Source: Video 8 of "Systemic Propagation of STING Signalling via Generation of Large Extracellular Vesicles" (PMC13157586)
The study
The authors use a Drosophila larval tumour model, in which patches of cells (clones) in the eye-antennal disc express oncogenic Ras (RasV12) and lack the polarity gene scribble. They study large extracellular vesicles and test what the cytosolic-DNA response protein STING does in the tumour cells.

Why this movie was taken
It belongs to a set comparing RasV12, scrib-/- clones with the same clones in which Sting is knocked down by one of three RNAi lines. By its file label, this one is the VDRC Sting RNAi line; the frames carry no genotype label. The disc was dissected from a third-instar larva and filmed live in culture medium by confocal microscopy. GFP (green) marks the clone cells; unmarked tissue and medium look dark. Single panel, projection of a 10 µm stack. The printed clock runs from 0 to 22 min 51 s over 22 frames, about 65 s apart. Scale bar 5 µm.

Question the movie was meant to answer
How does the edge of the GFP-marked tissue behave over about 23 min, and does any GFP-positive material separate from it or not?

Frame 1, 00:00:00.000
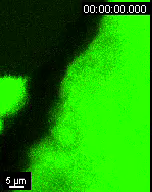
The GFP-marked cells here are tumour cells of an eye-antennal disc, an epithelial sac that normally stays a single polarized sheet. Scribble helps hold the basolateral domain and junctions in place, and its loss lets cells round up and pile into disorganized masses. RasV12 adds growth and survival signalling, so cells that would otherwise tend to be eliminated overgrow instead. Tumour cells can also shed large vesicles, typically when actomyosin pressure pushes out membrane that then pinches off. By its file label, this clone also carries Sting RNAi, so the movie asks whether cells with reduced STING still bud and release GFP-filled material.

At the start, the tumour forms a dense, continuous mass with a gently undulating margin and no narrow-necked bud. Its signal is so saturated that individual cells cannot be resolved. Near the margin, a rounded, brighter area about 7 µm across is probably a cell or shallow bulge, and worth following. Across a dark gap of roughly 11 µm lies a second GFP-positive body, at least 9 by 13 µm and cut off by the field edge. It could be another tumour lobe or material released earlier; one frame cannot distinguish these, and its separation was not witnessed.

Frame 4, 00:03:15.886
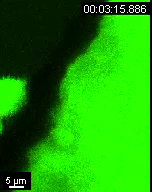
The tumour margin holds its shape over these three minutes. No part of it swells into a bud, narrows to a neck or releases GFP-positive material into the gap. The rounded area near the margin keeps its size and stays embedded in the mass, more like a resident cell or stable bulge than a growing vesicle. Its outline varies only as much as noise between frames.

The cortex here is probably holding against internal pressure, with no large, lasting detachment of membrane from actomyosin. In other cells, though, a bleb can expand and retract within about a minute or two, so brief ones could be missed at this sampling, and saturation could hide activity inside the mass.

The body across the gap also stays put, moving about half a micron at most. Free-floating debris would probably wander more, which slightly favours another tumour lobe or something attached. Three quiet minutes cannot show whether reduced STING is responsible.

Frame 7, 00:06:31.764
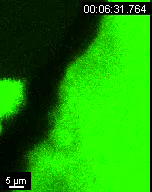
The tumour edge remains intact for another three minutes, with no sign that cells are budding or releasing GFP-filled material. The margin keeps the same gentle bends and shallow notch, no neck forms, and nothing GFP-positive appears in the gap. The rounded area beside the margin still sits within the mass at about the same size. By now it has outlasted a typical bleb in other cells, which expands within about 30 seconds and retracts over 1 to 2 minutes (PMC4632591), so a resident cell or stable bulge remains the better reading.

The body across the gap shifts by about 0.6 µm, partly along the edge and partly away from the tumour, spread over the three minutes and without rounding up or splitting. The rounded area and the tumour margin shift the same way by nearly as much, so a small movement of tissue or sample is more likely than active retraction. The gap itself widens only by about 0.3 µm. This leaves open whether the body is attached tissue or material shed earlier. The persistent quiet fits low shedding with reduced STING, but one edge cannot establish the cause.

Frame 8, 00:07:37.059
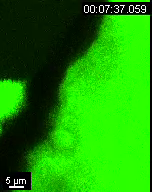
The tumour cells keep a continuous edge through this minute. The margin follows the same bends, no bud or neck forms, and no GFP-positive material appears in the gap. The rounded area near the margin stands out as a brighter core about 6 to 7 µm across with a dimmer rim, in nearly the same contrast in both frames, and it has neither grown nor moved outward. That would suit a whole rounded cell sitting among its neighbours, as loss of Scribble could produce, though a fold in the tissue could look the same.

The body across the gap, the rounded area and the facing margin all slide by about half a micron in the same direction along the edge, so the tissue or sample has moved as one and the body has not retracted further. A sliver of GFP signal lies just below the body at the field edge in both frames. The body may therefore belong to a larger structure outside the view, which again slightly favours tumour tissue over a lone vesicle without settling it.

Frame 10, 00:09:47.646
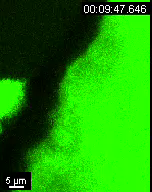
The tumour cells still hold a continuous margin over these two minutes. The edge keeps its bends and shallow notch, with shifts of no more than about half a micron, no neck forms, and no GFP-positive material enters the gap. Nearly ten minutes in, no lasting bulge has built up at this edge, so any pressure inside these cells is probably still being contained by their cortex and contacts.

The rounded area stays in place within the mass. Its core remains brighter than its rim, only slightly less so than before, and it neither swells outward nor pinches off. A persistent core and rim suit a rounded cell or a fold held inside the tumour better than passing noise.

The body across the gap shifts with the margin by about 0.4 µm and keeps its blunt shape, and the sliver beside it at the field edge remains. That steadiness still suits anchored tissue, though settled, previously shed material would look the same.

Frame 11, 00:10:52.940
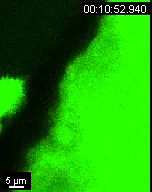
The tumour cells again keep their edge closed over this minute: the margin follows the same bends and shallow notch, with no bud or neck and no GFP-positive material entering the gap. The cortex and cell contacts are probably still containing the pressure inside these cells, although the briefest blebs between frames could be missed.

The rounded area near the margin keeps its brighter core and dimmer rim at much the same contrast, without growing or moving outward relative to its neighbours. Its persistence in the same place in the mass suits a real resident cell or fold, though saturation limits that reading.

The body across the gap, the rounded area and the tumour margin all slide back along the edge together by about 0.5 to 0.6 µm, largely undoing the slow slide of the previous ten minutes. Separate pieces moving as one and then reversing points to movement of the tissue or sample, not to cells crawling or contracting. The body keeps its blunt shape and its distance from the tumour, with the sliver still beside it, so its origin remains unresolved.

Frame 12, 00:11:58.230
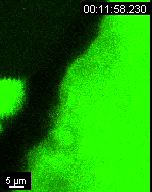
The tumour cells still keep a closed edge, with no bulge, neck or released GFP-positive material over this minute. A faint fringe of GFP signal, about 3 µm deep, lies along the margin just above the rounded area in both frames. It has kept nearly the same depth since the movie began. It is probably thin or slightly out-of-focus cell material at the sloping edge of the mass, since it neither swells nor detaches as a forming vesicle would.

The rounded area keeps its size of about 6 to 7 µm, and its rim becomes a little dimmer against the core, which again favours a real resident cell or fold over noise. It sits about 0.4 µm further along the edge. The margin, dimmer patches elsewhere in the mass and the body across the gap all shift by a similar amount in the same direction, so tissue or sample movement explains this better than a cell migrating or being extruded.

The body keeps its blunt shape and its distance from the tumour, so its origin stays open. At about halfway through, no shedding has been seen at this edge.

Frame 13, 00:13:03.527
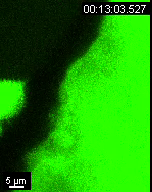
The tumour cells keep their edge closed for another minute, and no GFP-positive material buds off or crosses the gap. The faint fringe above the rounded area is still a thin, dim border that has neither swollen nor narrowed at its base. Its unchanged depth fits cell material on the sloping flank of the mass better than a vesicle being made.

The rounded area, the dimmer patches below it, the body across the gap and the upper margin all shift about 0.5 µm the same way along the tumour edge. Such shared movement points to displacement of the tissue or sample as one piece, not to cells crawling or being extruded. The body keeps its blunt shape and its distance from the tumour. Moving in step suits tissue joined outside the view, but shed material resting against the disc could be carried along too, so its origin stays open.

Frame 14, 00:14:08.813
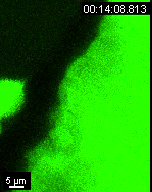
The tumour cells keep a closed edge through this minute too, with no neck forming and no GFP-positive material separating into the gap. The faint fringe above the rounded area persists as a low, broad-based border that blends into the mass. A blebbing cell would be expected to round this border up or pull it back, so thin cell material on the sloping flank remains the better reading.

The rounded area, the body across the gap and the upper margin all slide back along the edge by about 0.2 to 0.5 µm, with little change in size or shape. Because the margin moves with them, their spacing hardly changes, and another reversal of direction again suits back-and-forth movement of the tissue or sample. The body is carried along without rounding up or retracting, so whether it is anchored tissue or settled material stays open.

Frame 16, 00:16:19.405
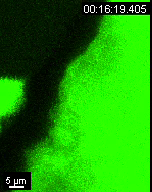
The tumour cells hold their closed edge for two more minutes, with no neck forming and no GFP-positive material crossing the gap. The faint fringe above the rounded area looks slightly brighter and grainier in the last frame, but once shared tissue movement is allowed for, its outer limit stays within about 0.2 µm of where it was. It remains broad-based and continuous with the mass. A bleb or budding vesicle should push outward, round up and narrow where it joins the cell, so thin cell material on the sloping flank remains the better reading. A pinpoint bright speck in the fringe appears only in the last frame, so it could be noise.

The rounded area, the body across the gap and the upper margin slide further back along the edge by about 0.3 to 0.5 µm, keeping their shapes. Earlier shared slides have already reversed direction, so this looks like more of the same slow back-and-forth movement of tissue or sample, and does not suggest shedding.

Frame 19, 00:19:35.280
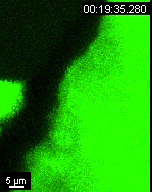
The tumour cells keep a closed edge for another three minutes, with no bud or neck and no GFP-positive material entering the gap. The faint fringe above the rounded area remains a low, broad-based border that has not extended, as expected of a sloping flank. The pinpoint speck was gone a minute later, so it was probably noise rather than a small vesicle.

The body across the gap, the rounded area and the upper margin all slide along the edge by about 0.7 to 0.8 µm, with little change in shape. This again reverses the preceding slide and fits back-and-forth movement of the tissue or sample. Beneath that shared movement the gap has slowly widened, from about 11.1 µm at the start to about 11.8 µm now. The body is thus not moving perfectly in step with the tumour, and slow tissue deformation or a loosely held body could both explain it. Its origin stays unresolved. Nearly 20 minutes without visible release is consistent with little shedding when STING is reduced, but only the comparison clones can test that link.

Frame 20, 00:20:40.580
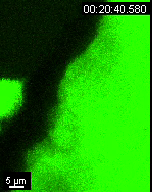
The tumour cells keep a closed edge over this minute, with no bud or neck and no GFP-positive material entering the gap. The rounded area, the upper margin and the body across the gap all slide back along the edge by about 0.4 µm, undoing roughly half of the last shift. Separate pieces moving together and then back again fits movement of the whole tissue or sample better than cells crawling, contracting or being extruded.

The faint fringe above the rounded area moves with the rest and stays broad-based, as thin cell material on the flank of the mass should, whereas a growing vesicle would change shape relative to its neighbours. The body keeps its blunt outline and very nearly its distance from the tumour, and the sliver below it is still faintly there. Its repeated movement in step with the mass slightly favours a physical link outside the view, but sample movement would carry settled material too, so its origin remains open.

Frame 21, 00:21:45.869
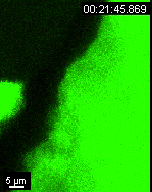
The tumour cells keep a closed edge through this minute as well, with no bud or neck forming and no GFP-positive material entering the gap. The rounded area, the body across the gap and the upper margin all slide about 0.6 to 0.7 µm along the edge, reversing the last shift. Moving together, they keep their spacing, which again fits back-and-forth movement of the tissue or sample, with no sign of cells contracting or being extruded.

The margin around and below the shallow notch keeps its broad shape as it shifts with the rest. Allowing for that movement, no stretch of it advances by more than about 0.2 µm, so there is no sign of a bleb swelling there.

The body keeps its blunt shape and roughly the same gap from the tumour, so its origin is still unresolved. After nearly 22 minutes, this edge shows no sustained budding or release, consistent with low shedding when STING is reduced, though the movie alone cannot show that STING is the cause.

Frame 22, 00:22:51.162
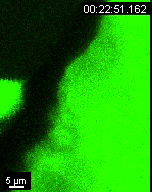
The tumour cells end the movie with their edge still closed: in this last minute no bud or neck forms and no GFP-positive material enters the gap. The rounded area, the upper margin and the body across the gap all slide back along the edge by about 0.6 to 0.8 µm, continuing the back-and-forth movement of tissue or sample.

The rounded area keeps its brighter core and dimmer rim in its original place in the mass. A resident cell or fold is therefore still the best reading, though saturation hides most cell boundaries.

Over about 23 minutes, this edge shows no sustained blebbing or visible release. Cortex and cell contacts are probably containing internal pressure, but the briefest blebs, small vesicles and events elsewhere could be missed. The gap to the separate body has widened slowly, from about 11.1 to 11.9 µm, with no sign of material passing between them; the body's origin remains unresolved. The quiet edge is consistent with low shedding when STING is reduced; testing that link needs the clones without Sting RNAi and the other RNAi lines.

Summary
In this tumour, RasV12 drives growth and survival, while loss of Scribble weakens polarity and lets cells pile up. Large vesicles can form when actomyosin pressure pushes out membrane that then pinches off; by the file label, these cells also carry Sting RNAi. At 0 min the tumour is a dense GFP-positive mass with a smooth margin. A rounded area near the margin, with a brighter core 6 to 7 µm across and a dimmer rim, stays embedded from 0:00 to 22:51, suggesting a resident cell or fold. A faint, broad-based fringe about 3 µm deep beside it is also present throughout and neither rounds up nor detaches. The margin, rounded area and body across the gap slide back and forth along the edge together by about 0.3 to 0.8 µm, best explained by tissue or sample motion. Beneath this, the body ends about 1.7 µm from its starting place. The facing margin moves about 1 µm the same way, so the gap widens slowly by about 0.8 µm. Cortex and cell contacts probably contain the internal pressure.

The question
The GFP-marked edge stays continuous, and no GFP-positive material visibly separates from it. The frames at 0:00, 7:37, 13:03, 19:35 and 22:51 show the same bends and shallow notch, with no neck and no new body in the gap. In the matching clones without Sting RNAi (Supplementary Video 5), filmed about every 63 s, round GFP-positive bodies roughly 2 to 3 µm across sit at or just off the margin. Bodies that size and brightness would have been seen here. The other two Sting RNAi clones in the set (Videos 6 and 7) also show none. The comparison therefore supports reduced shedding with less STING, but it rests on one disc edge per genotype, at different display brightness, and no frame here measures STING. In other cells, blebs expand in 10 to 30 s and retract over 1 to 2 min (PMC4632591), so sampling every 65 s would probably catch many but not all. Small or dim vesicles, and events hidden by saturation or outside the field, could be missed. The body across the gap was already separate in this view at 0:00, so earlier release cannot be excluded.

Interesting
The separate body keeps its blunt shape while its gap to the tumour widens from about 11.1 to 11.9 µm, and the sliver below it fades as it shifts toward the field edge. It could be a lobe joined outside the view or settled, previously shed material. It is far larger than the bodies in the control clone, so I slightly favour a lobe; a wider field, full z-stack and membrane marker would decide.

The rounded area could be a rounded tumour cell retained by its neighbours, or a fold. Confidence is moderate: its core and rim persist when frames are averaged, but saturation hides most boundaries. Lower laser power with membrane and nuclear markers would test this, and a death reporter would show whether it is dying.

Dim patches several µm across persist within the mass, including near its lower margin. They could be unmarked cells caught in the tumour, low-GFP cells or thinner tissue. Confidence is low in a projection; single optical sections with a marker for all nuclei would distinguish these.

